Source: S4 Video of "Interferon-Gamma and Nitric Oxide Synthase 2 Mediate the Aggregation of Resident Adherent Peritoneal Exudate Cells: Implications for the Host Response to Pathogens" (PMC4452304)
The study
The authors culture resident adherent peritoneal exudate cells (APECs, mostly macrophages) from mice. They test how the cytokine interferon-gamma, and nitric oxide made by the enzyme Nos2, affect the behaviour of these cells, using normal C57BL/6 mice and mice lacking Nos2.

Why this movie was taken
It is one of a set of live recordings comparing normal and Nos2-knockout APECs, with and without interferon-gamma. This one shows Nos2-knockout APECs given 25 U/ml interferon-gamma. It is a single-panel transmitted-light view with no fluorescent marker, taken with a 40X objective at 37°C and 5% CO2. The caption says filming was 18–24 h after treatment, one image every 5 min, played at 9 frames per second. The printed clock (top right) counts from the start of filming, 00:00:00 to 04:12:30 in the last usable frame; this is shorter than the stated 6 h, and the frame interval does not clearly match 5 min. A scale bar in µm is at bottom right, but its value is hard to read.

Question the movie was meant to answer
How do interferon-gamma-treated cells without Nos2 move, and what shapes do they have over time?

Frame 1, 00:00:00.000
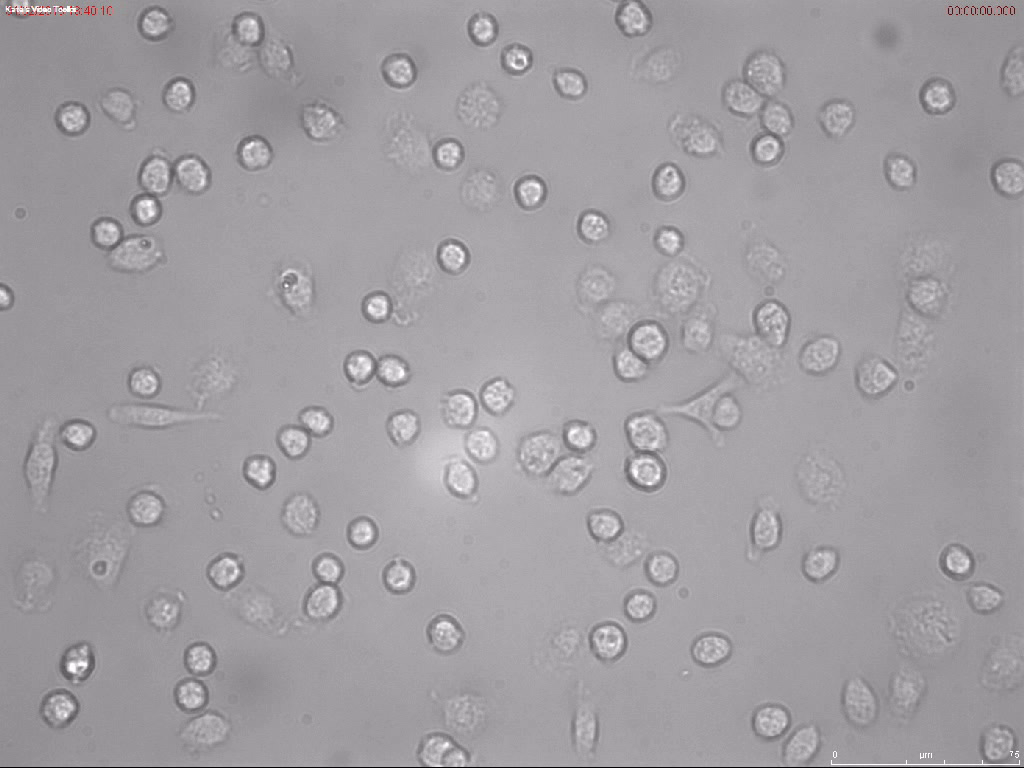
These are resident adherent cells from the mouse peritoneum, mostly macrophages, which normally patrol the cavity, engulf debris and crawl by pushing out actin-rich protrusions, gripping the substrate and retracting the rear. In macrophages generally, interferon-gamma signals through STAT1 to switch on many genes, including Nos2, whose product makes nitric oxide from arginine. Nitric oxide can inhibit mitochondrial respiration and modify proteins, including cytoskeletal regulators. These cells should still sense interferon-gamma but cannot make Nos2-derived nitric oxide, so the recording asks how they move and shape themselves when activated without it.

About 18 h into treatment, the population is mixed. Many cells are compact and round with sharp, refractile edges, suggesting weak spreading; some of the smaller ones may be peritoneal lymphocytes, which cannot be identified without markers. Others have flattened into thin, granular discs with faint margins, so they probably adhere broadly. A minority are polarized: several spindle-shaped cells taper at one or both ends, and one stretches pointed processes beside a rounded neighbour. A few contain conspicuous round inclusions, possibly phagosomes or vacuoles. Cells touch in small groups without forming a sheet. These shapes suggest that some cells can polarize, but one frame cannot show whether they migrate.

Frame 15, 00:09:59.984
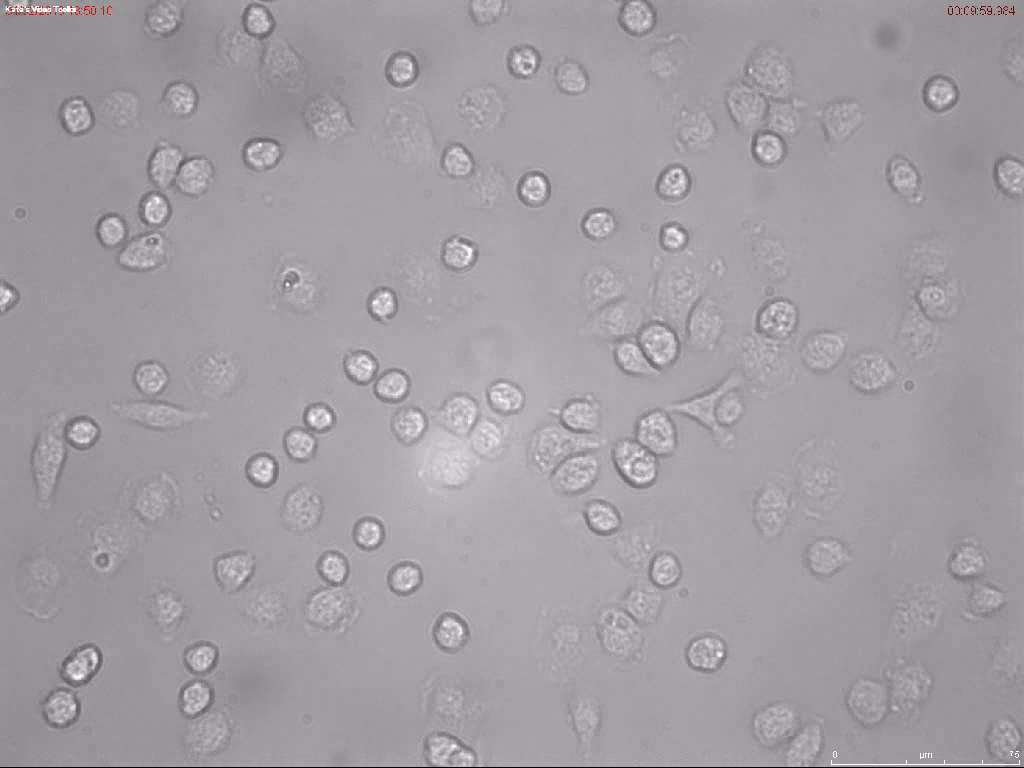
Many of the macrophages are spreading rather than travelling. Over about ten minutes, the compact oval cell at the centre of the field pulls in its pointed end and flattens into a broad, faint disc. Several other rounded cells in the lower half do the same, some gaining a thin, ruffled fringe around a granular body. Because neighbouring round cells stay sharp-edged while these widen, focus drift alone is an unlikely cause. In macrophages generally, such spreading comes from Rac- and Arp2/3-driven actin sheets anchored by new integrin adhesions, and that is probably happening here. It evidently does not need Nos2-derived nitric oxide.

Polarity is not fixed either: one short spindle loses its tail and rounds out as it flattens, while the longer spindles and the branched cell keep their shape and stay put. So the compact form is, for some cells, a temporary state. Spreading in so many cells at once could partly reflect recovery from handling or cooling before filming, which is a guess.

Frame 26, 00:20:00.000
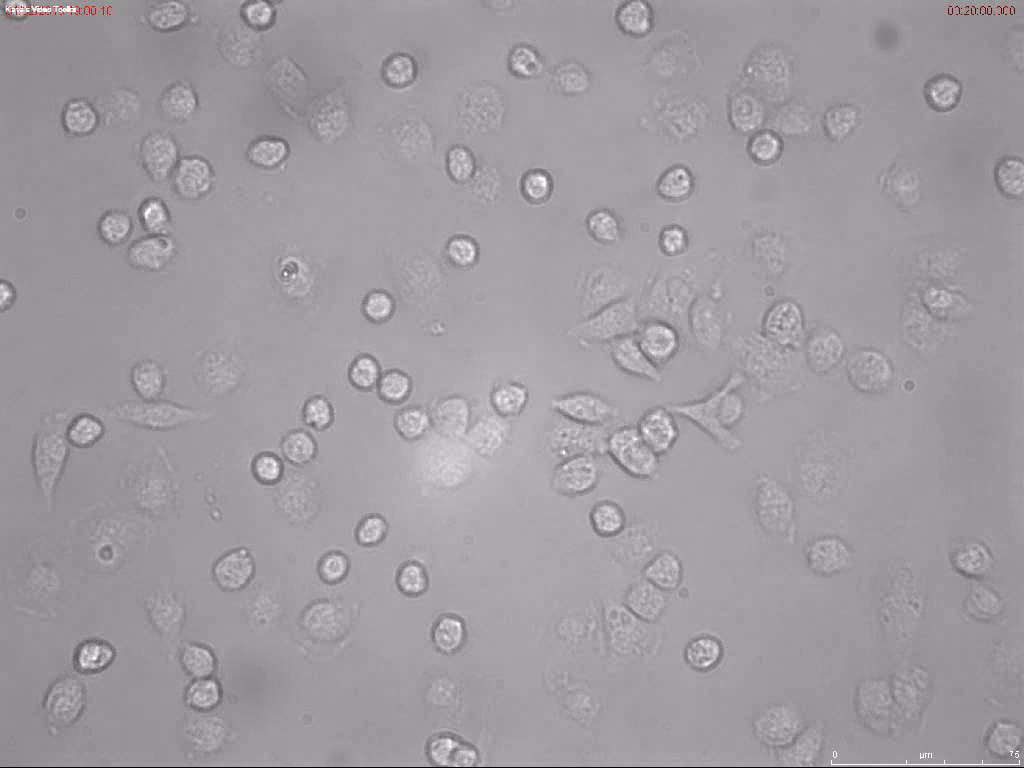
Some of these macrophages are now breaking symmetry, while others lose their polarity. In the cluster right of centre, a compact oval cell narrows step by step over the ten minutes into a spindle pointed at both ends. Its flattened neighbour withdraws a pointed process and becomes a faint granular patch. Just above, a broad, thin cell also draws out into a spindle beside a tapering one. In crawling macrophages generally, Rac-driven actin protrusion at the ends and RhoA-myosin contraction along the flanks produce this shape, and a similar balance is probably shifting here.

Elsewhere, a short-tailed cell and a spindle near the lower edge flatten into faint discs. Change in both directions weakens the earlier guess that spreading is simply recovery from handling. Most small round cells stay round and shift less than their own diameter, so shape is changing faster than position. Interferon-gamma-treated cells can evidently remodel without Nos2, but this movie alone cannot show what Nos2 loss changes.

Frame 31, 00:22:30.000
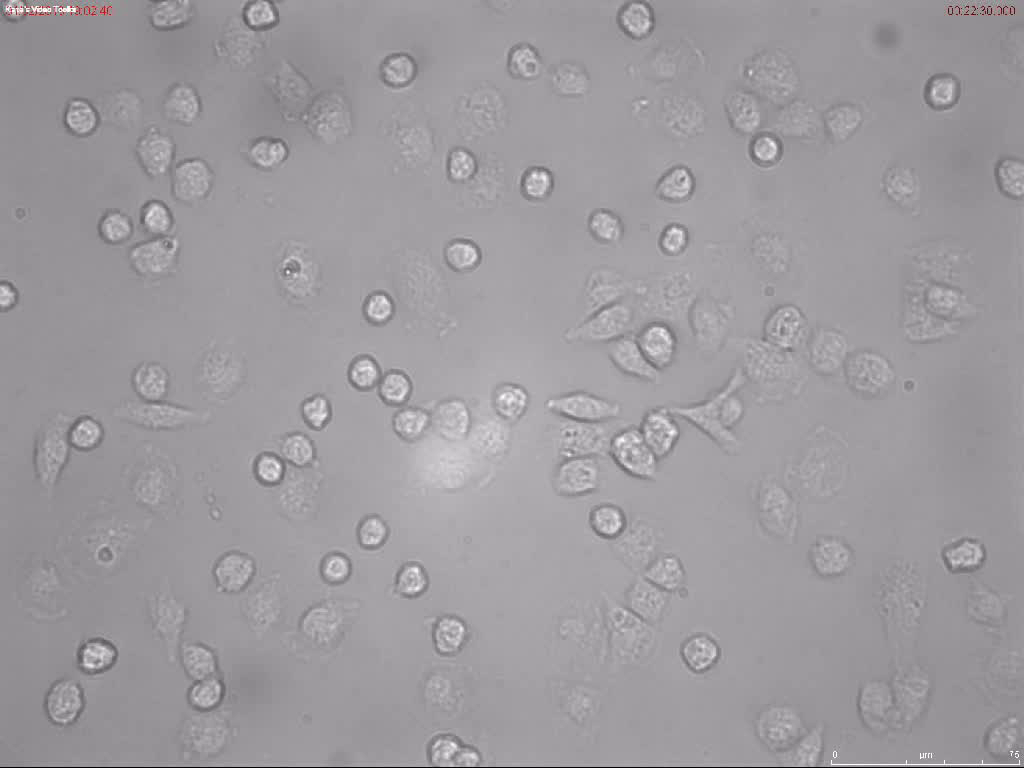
Protrusion and retraction are running side by side in these macrophages, and visible remodelling takes only two and a half minutes. Near the right edge, one granular cell draws into a compact, angular, sharp-edged body while the cell just below it flattens and fades. A little further up and inward, a faint disc puts out a broad, thin, ruffled fringe. Such opposite changes in near neighbours argue for cell-by-cell control, probably a local balance between Rac/Arp2/3-driven actin sheets and RhoA-myosin contraction, rather than a shared response to the medium.

Left of centre, a very thin macrophage extends its granular margin to a small body that previously lay just beyond it, and the body now looks fainter. This could be probing or the start of uptake, but engulfment is not shown. The new central spindle has sharpened at its ends, so its polarity persists, yet it has barely moved. Most round cells also stay put, some with slightly lumpier outlines.

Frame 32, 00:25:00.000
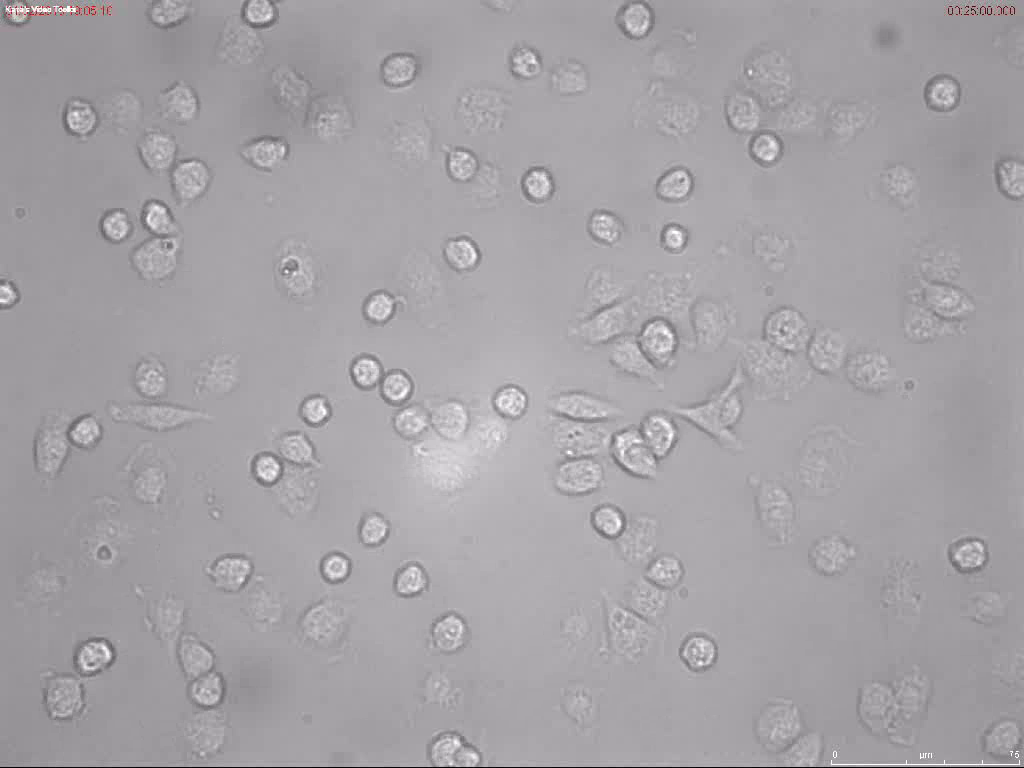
Small round macrophages are not inert: several now break symmetry without leaving their places. Left of centre, a sharp-edged round cell puts out a short lateral process, and another draws a point toward the flattened cell beside it. A rounded cell in the lower left becomes angular with a pointed end, while a granular cell near the right edge tightens into a spindle. Local actin assembly probably drives the new processes, with myosin contraction shaping the cell bodies.

Polarity is lost as readily. The angular cell near the right edge rounds up, and a spindle in the upper part of the central cluster broadens and blurs into a flatter form. The central spindle persists with blunter ends and almost no displacement.

The thin macrophage that seemed to reach a small body now looks smaller, and the body is no longer distinct. Withdrawal is possible, but the whole field also brightens by about 5% at this step, which can hide faint margins without any loss of focus; uptake remains unsupported.

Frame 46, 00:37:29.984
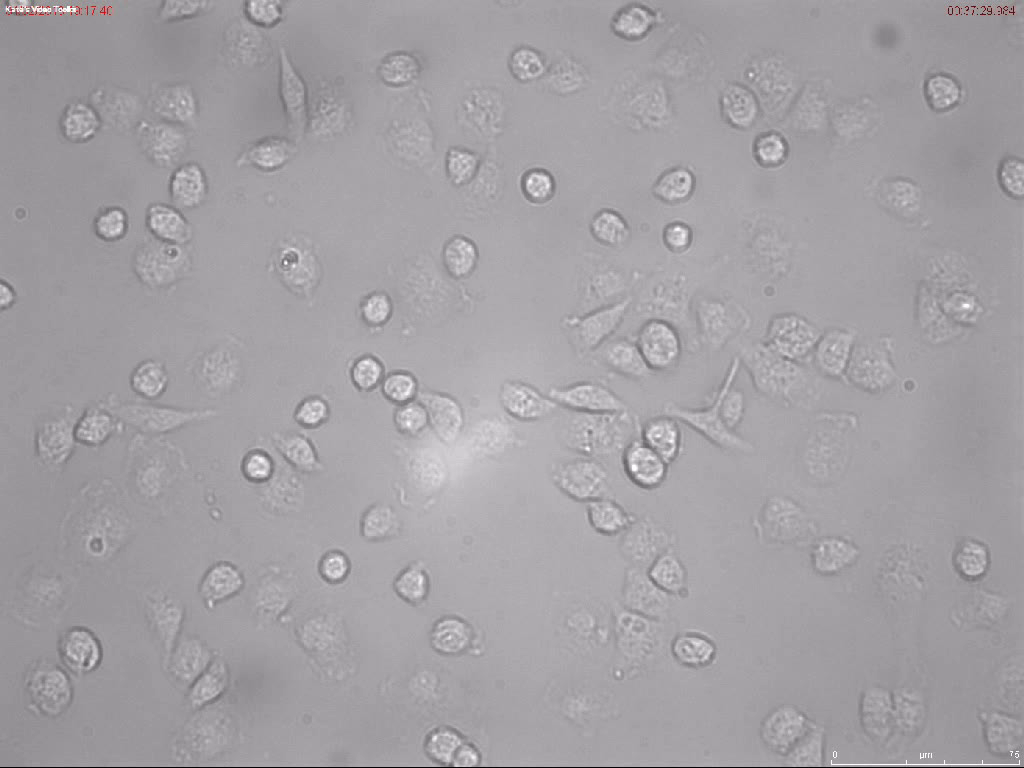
Rounded macrophages are now polarizing more clearly, sometimes ending up in contact with neighbours. The sharp-edged cell beside the central spindle first puts out a small bump facing away from it, loses that, turns angular, then extends a tapered process toward the spindle until their tips appear to meet. Trying one direction before settling on another fits local, competing actin assembly; attraction to the neighbour is only a guess. Just below, another round cell becomes pointed while the oval cell above it flattens.

In the upper left, a broad, faint cell narrows steadily over about ten minutes into a long spindle, so a well-spread cell can also polarize, probably by myosin-driven contraction along its flanks. The reverse continues: the spindle near the right edge shortens into a compact, refractile body over flatter neighbours.

Small roundness is therefore a poor guide to cell identity. Most cells still shift by less than a body length, so shape change without Nos2 continues to outpace net migration.

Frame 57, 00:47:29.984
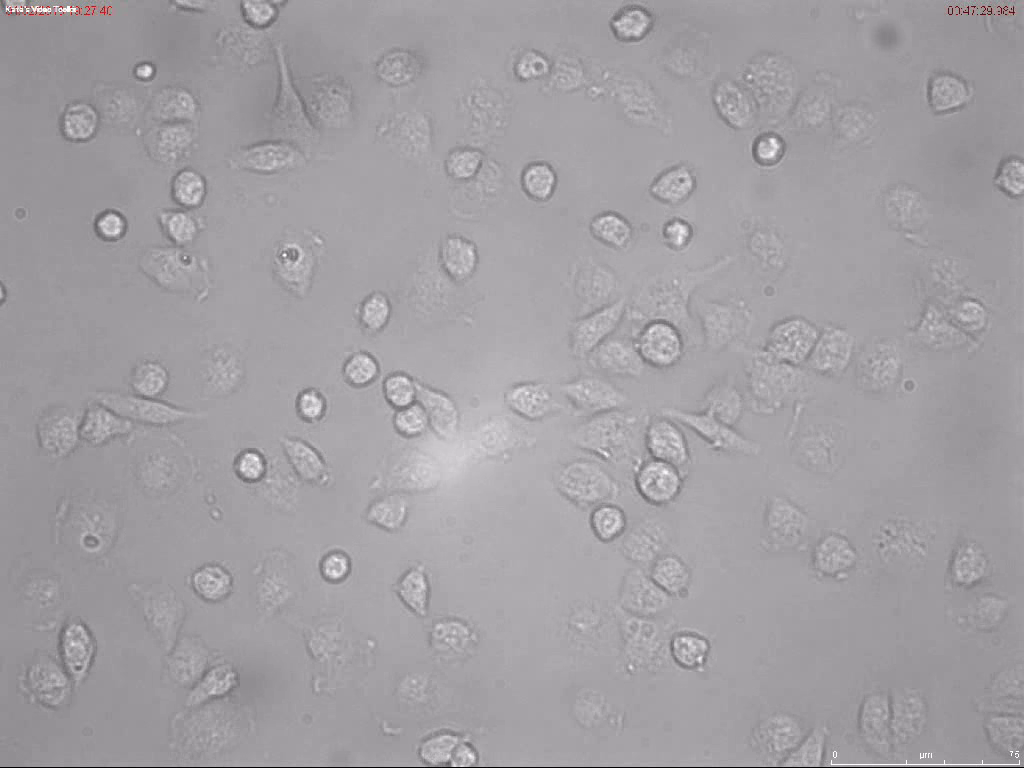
Polarity in these macrophages can persist for tens of minutes and then collapse within one or two frames. The central spindle and the branched cell to its right hold their form for most of this interval. Then, in the last two and a half minutes, the spindle shortens and flattens away from its neighbour, and the branched cell loses its long side process, leaving a single spindle. Losses this quick suggest adhesion release with myosin-driven retraction, though that is a guess. The pointed cell below the central cluster also rounds up, so its polarity was brief.

Other cells gain or use polarity. The spindle in the upper left widens into a fan while its thin tail stays put and its body advances modestly. The clearest crawler is a thin, granule-rich macrophage nearer the right edge: it moves about a cell width, roughly 14 µm, in these ten minutes, trailing a faint rear process that is gone by 00:45. Front-rear polarity can therefore become real travel without Nos2. A flat cell in the central cluster sends out a long tapered process, and a round cell at the lower left becomes a teardrop. The neighbours that touched have separated, so their contact was transient. Most cells still travel little.

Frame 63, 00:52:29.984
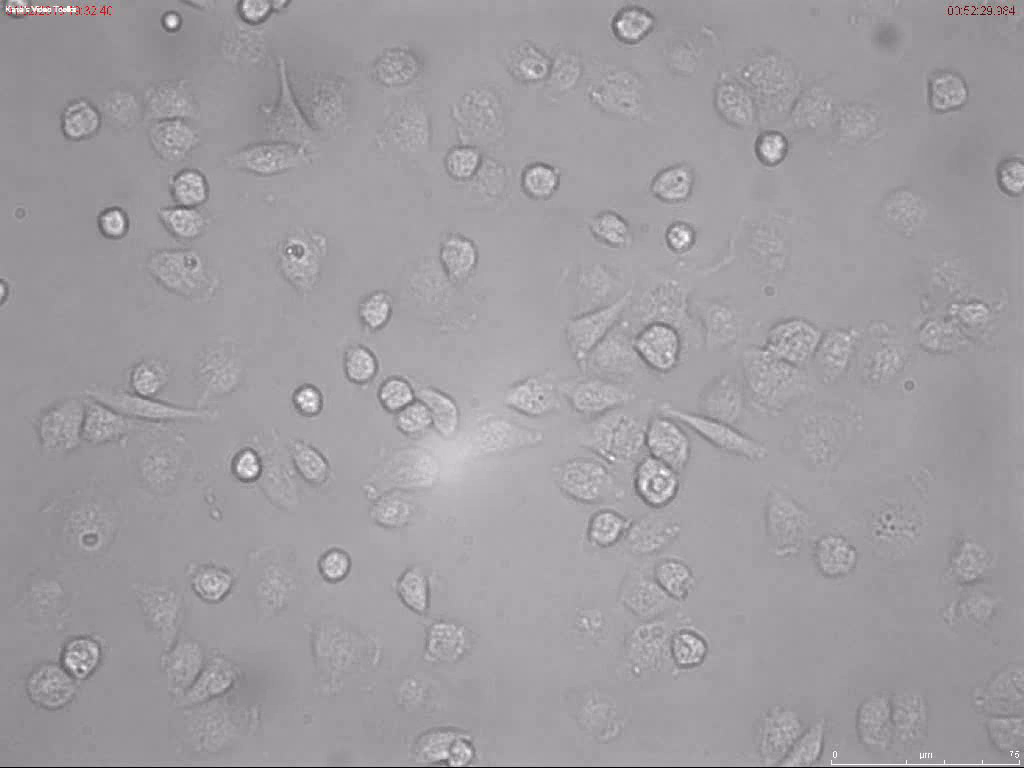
The macrophages keep a few stable axes of polarity while abandoning others. The lower-left teardrop loses its point within about two and a half minutes, then rounds up against a neighbour that also becomes rounder. The short spindle left of centre blunts into an oval, and a thin cell right of centre withdraws its slender process. Release of adhesions with myosin contraction is a likely cause, but unproven.

By contrast, the formerly branched cell remains a smooth, narrow spindle, and the left-hand spindle lengthens slightly at its tapered end. Once one axis wins, it can evidently outlast neighbouring attempts without Nos2. The upper-left fan has stopped advancing: its body looks thinner and its tail only slightly shorter, so its front-rear polarity has not yet become sustained migration.

One small refractile body near the top moves several of its own diameters in five minutes while nearby cells stay put. It may be a loosely attached cell or drifting debris, so it is not evidence of macrophage crawling.

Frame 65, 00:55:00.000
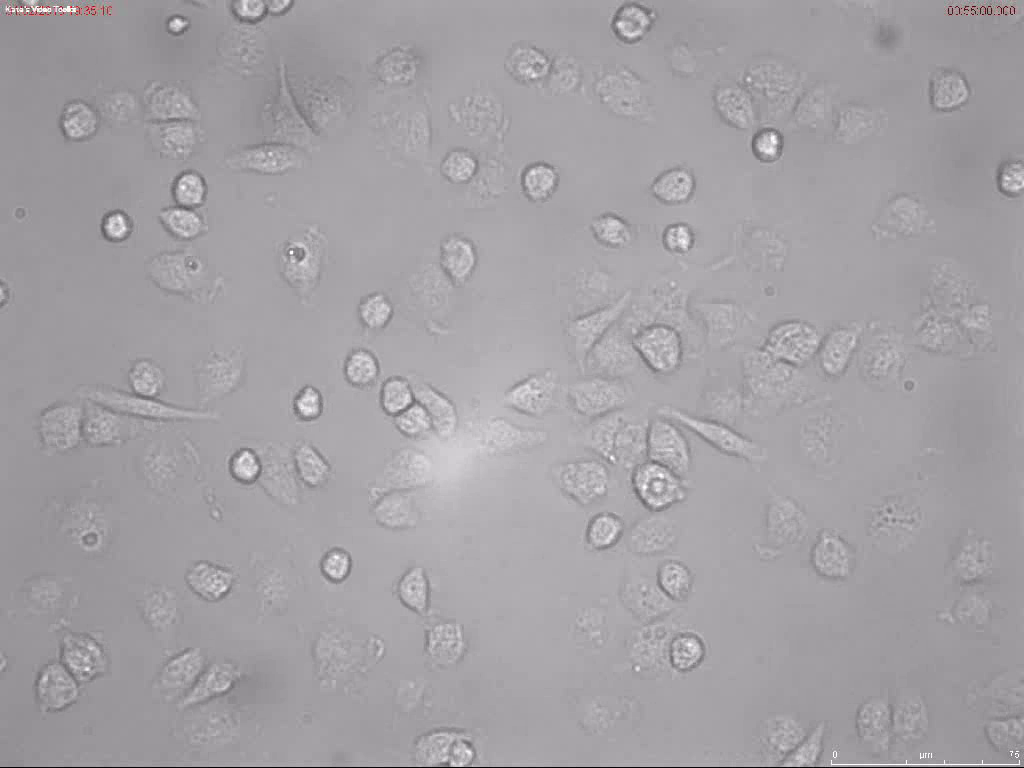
Loss of a point does not leave these macrophages inactive: the lower-left pair that had just rounded up becomes angular again within two and a half minutes. The upper cell broadens and puts out fine, irregular edge projections, while its neighbour tapers, so rounding there was a brief pause. Regrowth this fast probably reflects new local actin assembly rather than new gene expression.

Elsewhere, a round cell in the lower right gains a blunt point, and the broad, faint cell above and left of centre narrows, leaving a small curled fringe at its lower end. That may be a retraction remnant or a ruffle. The compact, refractile cell near the right edge flattens among its neighbours, reversing its earlier contraction, and the cell with the ring-shaped inclusion gains a small side protrusion.

The two established spindles barely change, and the upper-left fan keeps its tail anchored without clear advance. Without Nos2, edge activity therefore continues, but little of it becomes net travel.

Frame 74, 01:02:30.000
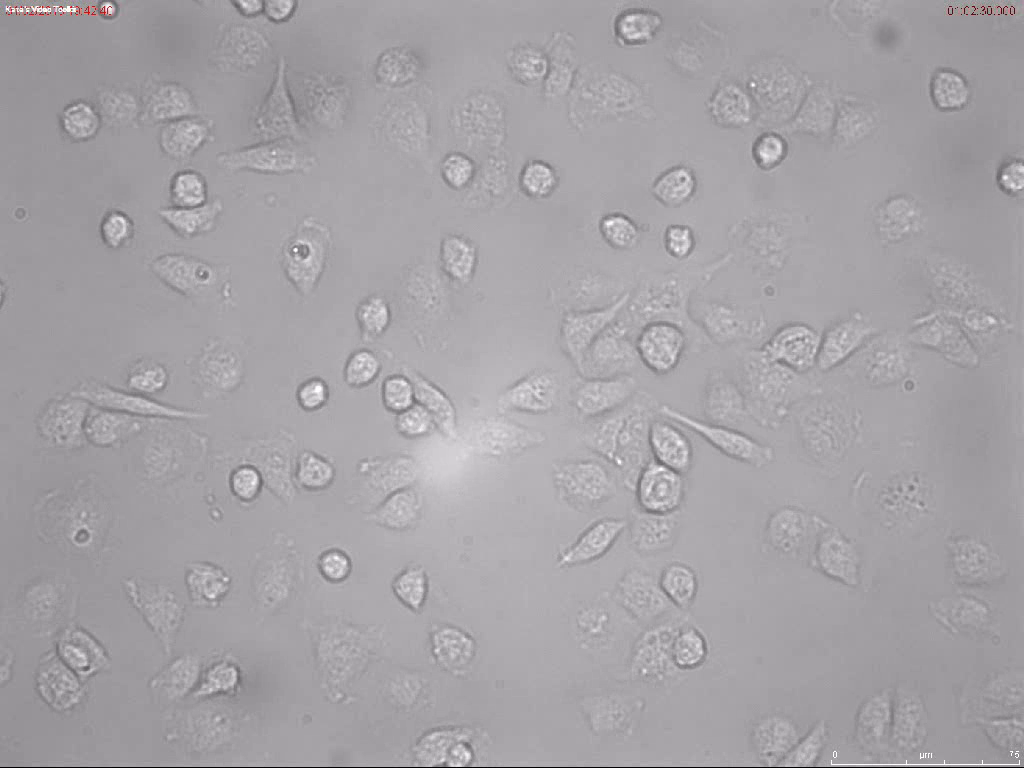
Symmetry breaking in these macrophages can be very fast. Just below the central cluster, a round, sharp-edged cell becomes a small spindle within two and a half minutes, then widens and lengthens over the next five while shifting only about a body width. Near the right edge, the flattened group draws out angular bodies and thin, overlapping processes mainly in the last two and a half minutes. Such speed fits rearrangement of existing actin and myosin, with new adhesions probably stabilizing the points.

Edge activity is briefer still. In the upper left, the flat cell with a dark inclusion forms a bright knob at one end, replaces it with a ruffled margin, and keeps only a small remnant as its body smooths, probably repeated protrusion and collapse at one site. A lower-left spindle shortens into a compact body while a nearby faint cell spreads into a tapered form.

The two established spindles persist nearly in place, and the anchored fan narrows without advancing. Without Nos2, these cells still polarize readily, but polarity rarely becomes travel.

